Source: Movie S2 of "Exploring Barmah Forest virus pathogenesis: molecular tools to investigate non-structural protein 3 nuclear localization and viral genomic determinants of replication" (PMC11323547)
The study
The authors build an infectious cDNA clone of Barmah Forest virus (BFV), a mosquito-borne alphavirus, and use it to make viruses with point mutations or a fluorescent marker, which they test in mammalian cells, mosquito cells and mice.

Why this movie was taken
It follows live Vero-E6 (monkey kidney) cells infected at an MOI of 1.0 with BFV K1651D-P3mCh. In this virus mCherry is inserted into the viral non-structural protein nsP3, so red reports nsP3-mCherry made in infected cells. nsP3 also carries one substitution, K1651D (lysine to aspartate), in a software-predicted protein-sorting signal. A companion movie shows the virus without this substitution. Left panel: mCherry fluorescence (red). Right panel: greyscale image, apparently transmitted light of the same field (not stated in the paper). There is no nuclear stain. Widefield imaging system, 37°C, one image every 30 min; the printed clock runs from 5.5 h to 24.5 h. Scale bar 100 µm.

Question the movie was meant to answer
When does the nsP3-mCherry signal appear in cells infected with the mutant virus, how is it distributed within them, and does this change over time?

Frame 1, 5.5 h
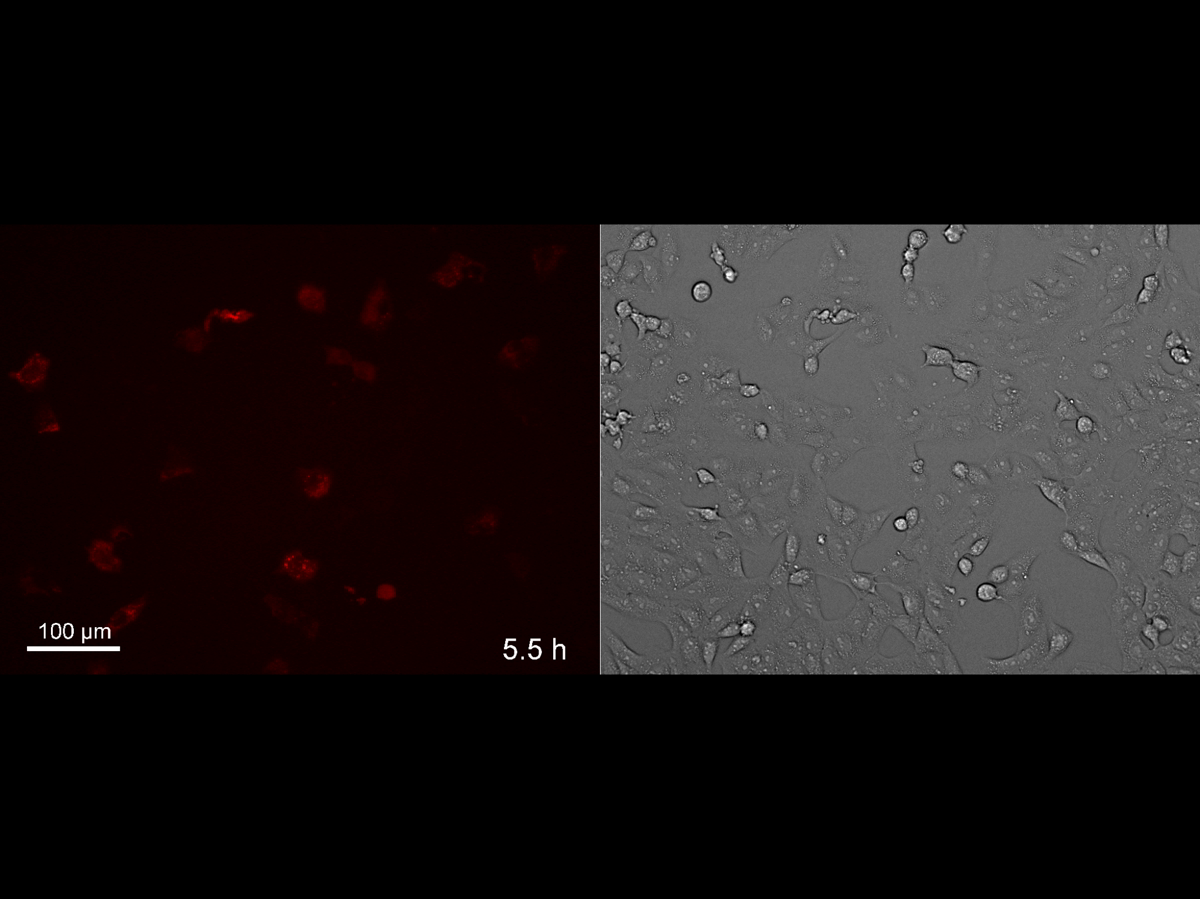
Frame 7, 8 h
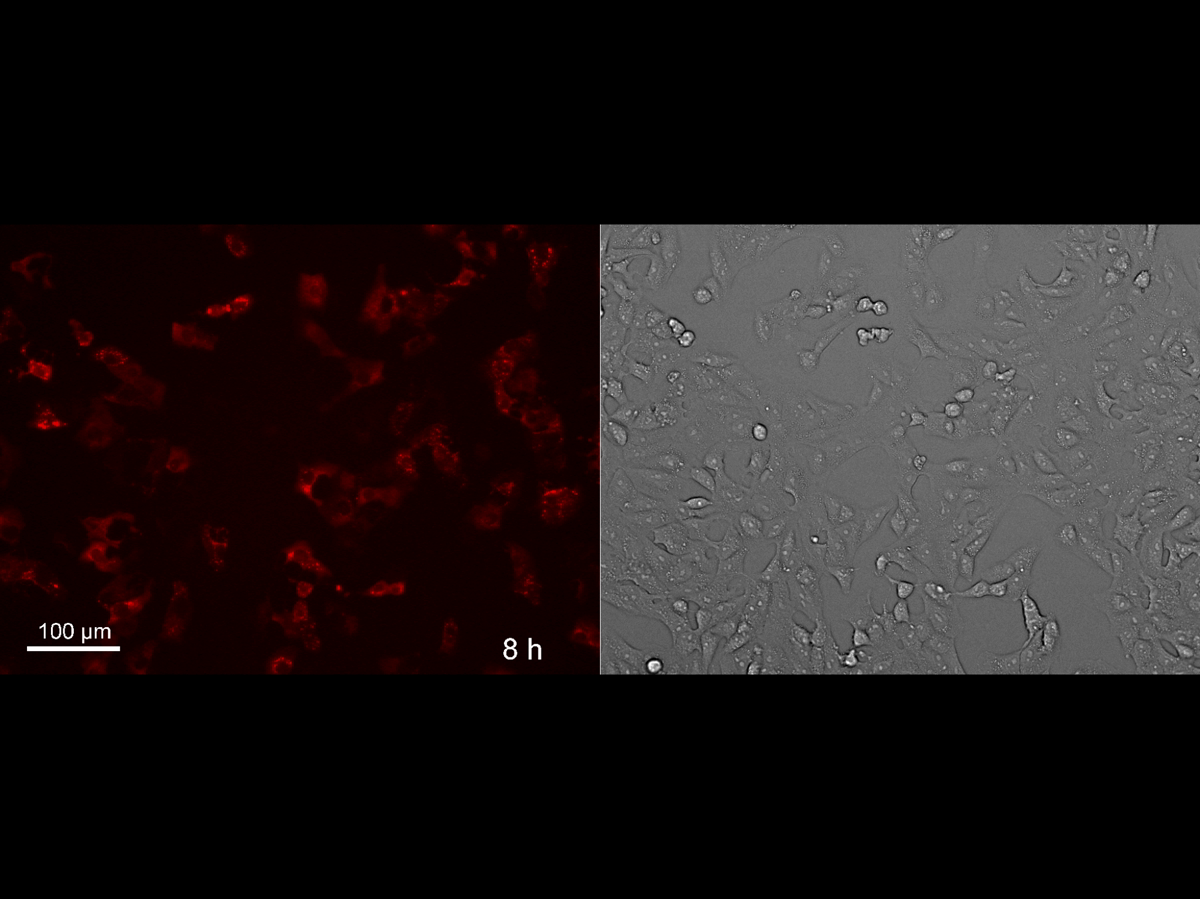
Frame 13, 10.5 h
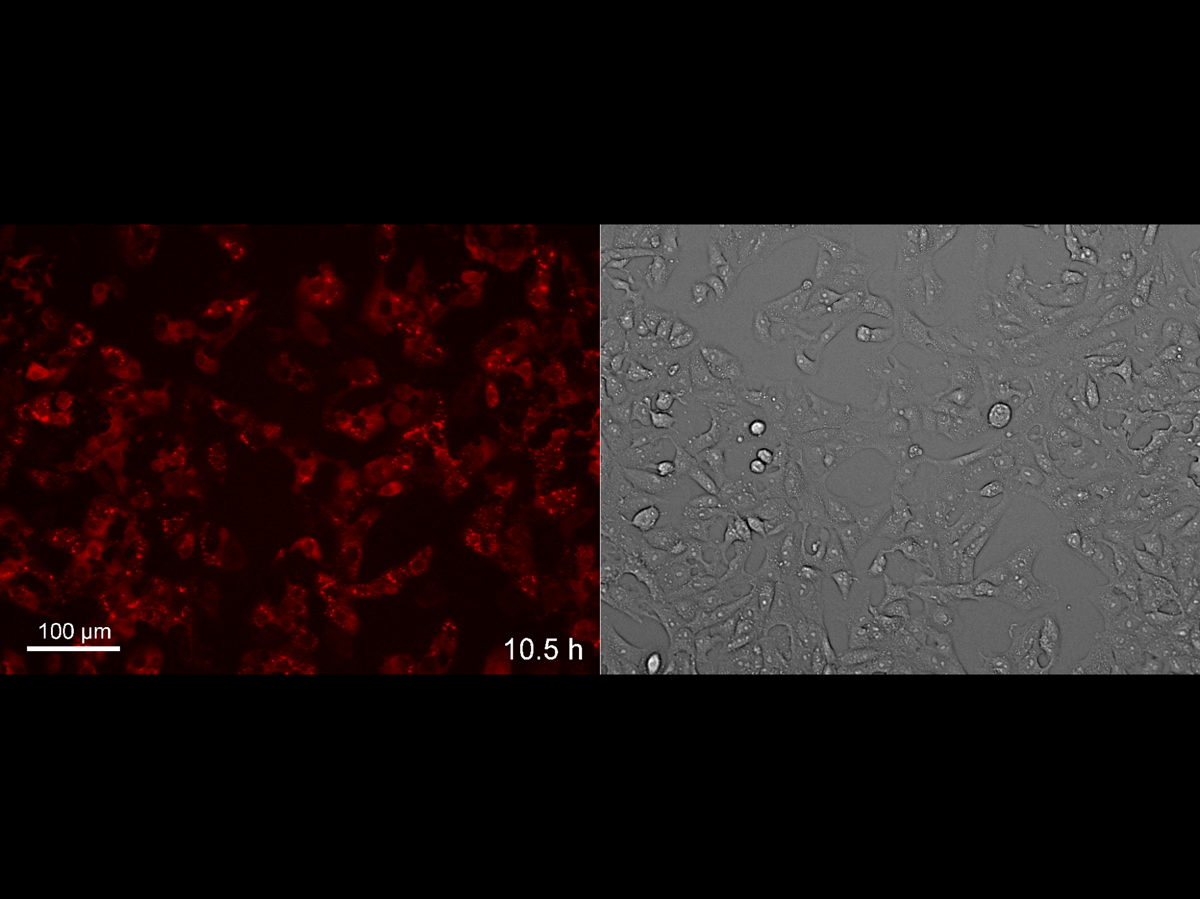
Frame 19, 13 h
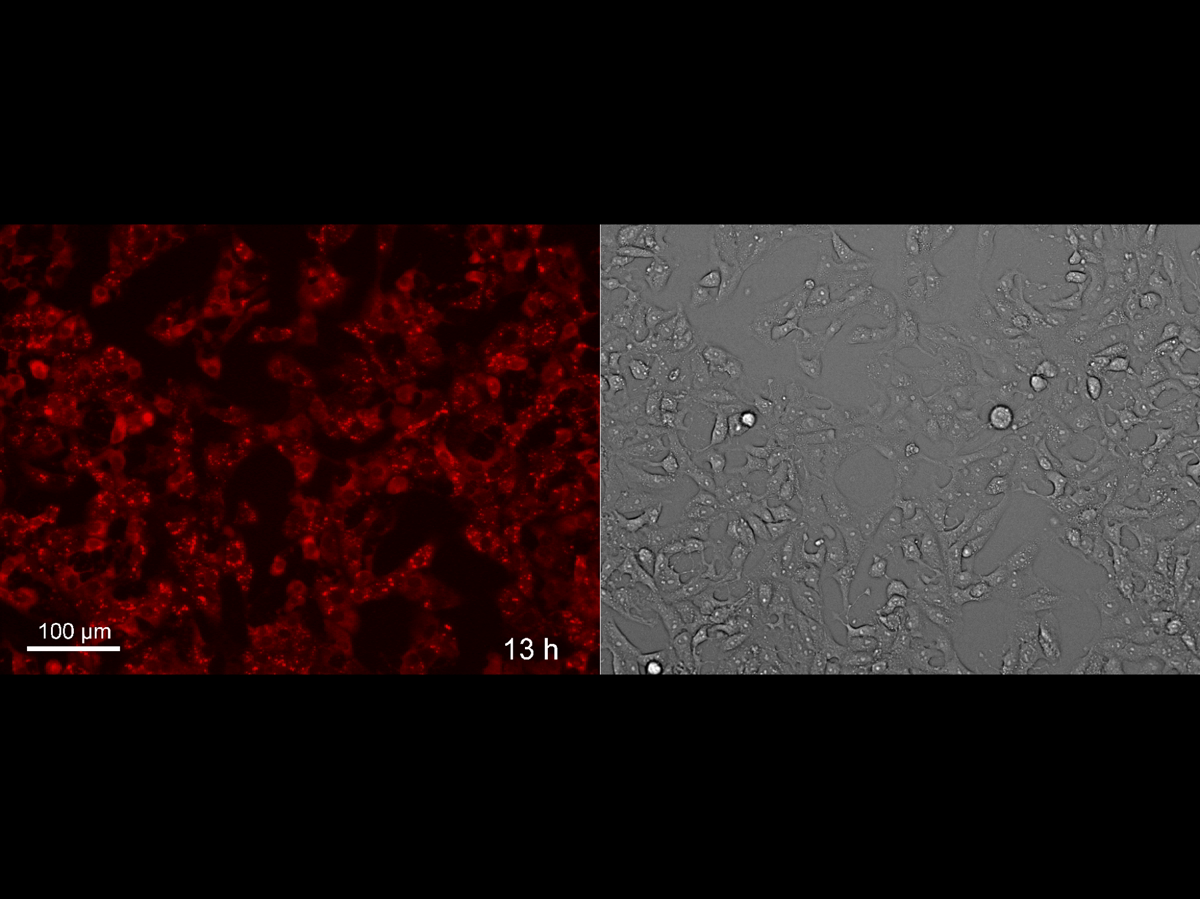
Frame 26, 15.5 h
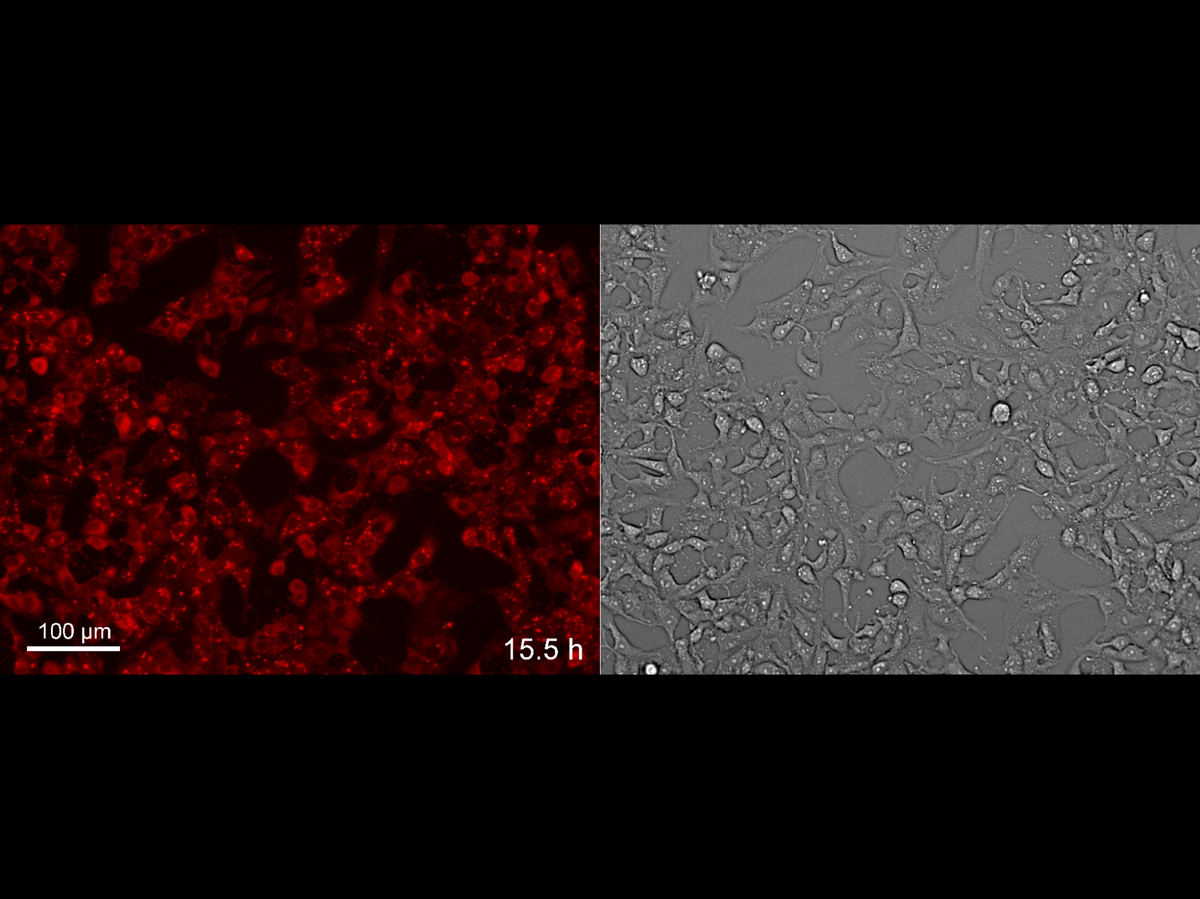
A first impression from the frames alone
K1651D nsP3 stays out of the nucleus for 19 h but still builds cytoplasmic foci. Seen: nuclei are dimmer than, or no brighter than, the surrounding cytoplasm in resolvable cells from 5.5 h to 24.5 h, while foci form within hours. In the companion movie, unsubstituted nsP3 fills nuclei brightly and also makes puncta. Inference: one charge reversal separates two nsP3 properties, probably by disabling nuclear import while leaving granule-forming interactions intact. Replicase protein also accumulates to a plateau without visible nuclear enrichment, so a nuclear nsP3 pool seems dispensable for its expression in Vero cells. Enhanced export or cytoplasmic retention could give the same picture.

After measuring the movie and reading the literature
Mutant viral protein avoids nucleus, keeps forming granules
Changing one amino acid in a Barmah Forest virus replication protein stops it collecting in the monkey-cell nucleus but not forming cytoplasmic granules, which the source paper already shows with sharper stained images and explains as loss of a nuclear import signal.

What the movie cannot test comes first. Nothing in it separates blocked import from stronger retention or export, and I found no importin, export-block or K1651R test in what I read of the paper. What is seen is loss of nuclear accumulation; loss of import is inferred.

In cells infected with unsubstituted Barmah Forest virus, red nsP3 fills the nucleus and also makes cytoplasmic specks; with K1651D the specks remain and the nuclear filling is lost. With nuclei chosen from the transmitted image, 11 of 15 mutant nuclei at 10.5 h were not enriched (median ratio 0.92), and 10 of 13 companion nuclei at 13 h were (median 2.88; p=0.027, one field each). Four mutant nuclei exceeded 1.2 and three companion nuclei were below 0.9; overlap between neighbours and compact cells probably explains most, but this is unproven without a nuclear stain. A looser automatic picker did not separate the medians at all, only the bright tail. Panels register to 1-2 pixels. Nine of 48 frames are duplicates.

Two parts need trimming. Specks are already present in about 5 of 21 red objects at 5.5 h, 3 of them clearly around a darker nucleus; one flat cell has no dark centre. And exclusion 'for 19 h' is not shown for the field: dark nuclei survive in individual cells at 20.5-24.5 h, but many cells are then compact and evenly bright, and the strict picker finds almost none after 16 h. The plateau is real: mean red 35.2 at 17.5 h, 36.2 at 24.5 h.

The best explanation, a disabled import signal with granule formation kept, is the paper's own. Its text cites this movie; Figures 6A, 6B and S1 show it confocally with DAPI in Vero, U2OS and MEF cells. The proposed growth curves are Figure 7. The nearest other paper I opened found a predicted signal in this nsP3 and showed that without G3BP it becomes exclusively nuclear, so retention is a serious rival; a diffuse mutant pool around dark nuclei favours loss of import.

'Dispensable' must be limited to expression in Vero cells. K1651D strongly lowers replicase activity in HEK293T, early titres in MEF and titres in mice, so the mutation is not a clean test of nuclear nsP3. Little is new beyond rough timing; the finding is largely correct and already published.

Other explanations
1. Stronger cytoplasmic retention, for example by G3BP: for, without G3BP BFV nsP3 becomes exclusively nuclear, so retention competes with entry; against, focus density is not clearly different between movies and some mutant cells have a diffuse pool around a dark nucleus. Not tested directly; about 9%. 2. Enhanced nuclear export: not tested in passages read, no positive evidence; about 3%. 3. Selective loss of nuclear nsP3: untested; tag size alone is excluded because the companion carries the same mCherry; about 2%. 4. Imaging artefact: blur would brighten nuclei rather than darken them, and DAPI confocal agrees; about 1%.

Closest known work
Nearest: PMC11323547 (source, opened): same virus, mutation, cells and conclusion, with confocal and virus-free tests. Left as new: only a rough time-resolved ratio and foci at 5.5 h in about 5 of 21 objects. PMC7905232 (opened, passages): 20 alphavirus nsP3s by transfection; BFV nsP3 granular and/or nuclear, predicted NLS in the HVD, exclusively nuclear without G3BP; no NLS point mutant found in what I read, no infection time course. PMC2275301 (not opened, abstract in search): SFV nsP2 NLS substitutions, similar logic in another protein. PMC6069192 (not opened, abstract in search): stable CHIKV nsP3/G3BP granules.

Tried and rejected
Nucleus-scale bright-blob detection in red finds compact mutant cells as well as nuclei, so its centre/ring ratio (about 2 mutant, 3-4 companion) is not a nuclear ratio. Strict nucleolus picker has no working positive control. Loose picker took debris, edges and uninfected cells; its medians do not separate the movies (companion 0.46-0.97, mutant 0.42-0.73); only the fraction above 1.2 does (companion 0.45/0.41/0.25/0.26/0.26, mutant 0.18/0.14/0.10/0.08/0.08). Faster spread in the mutant movie (18.2% versus 4.0% red area at 7.5 h) was not interpreted: one field each, effective dose not verified.

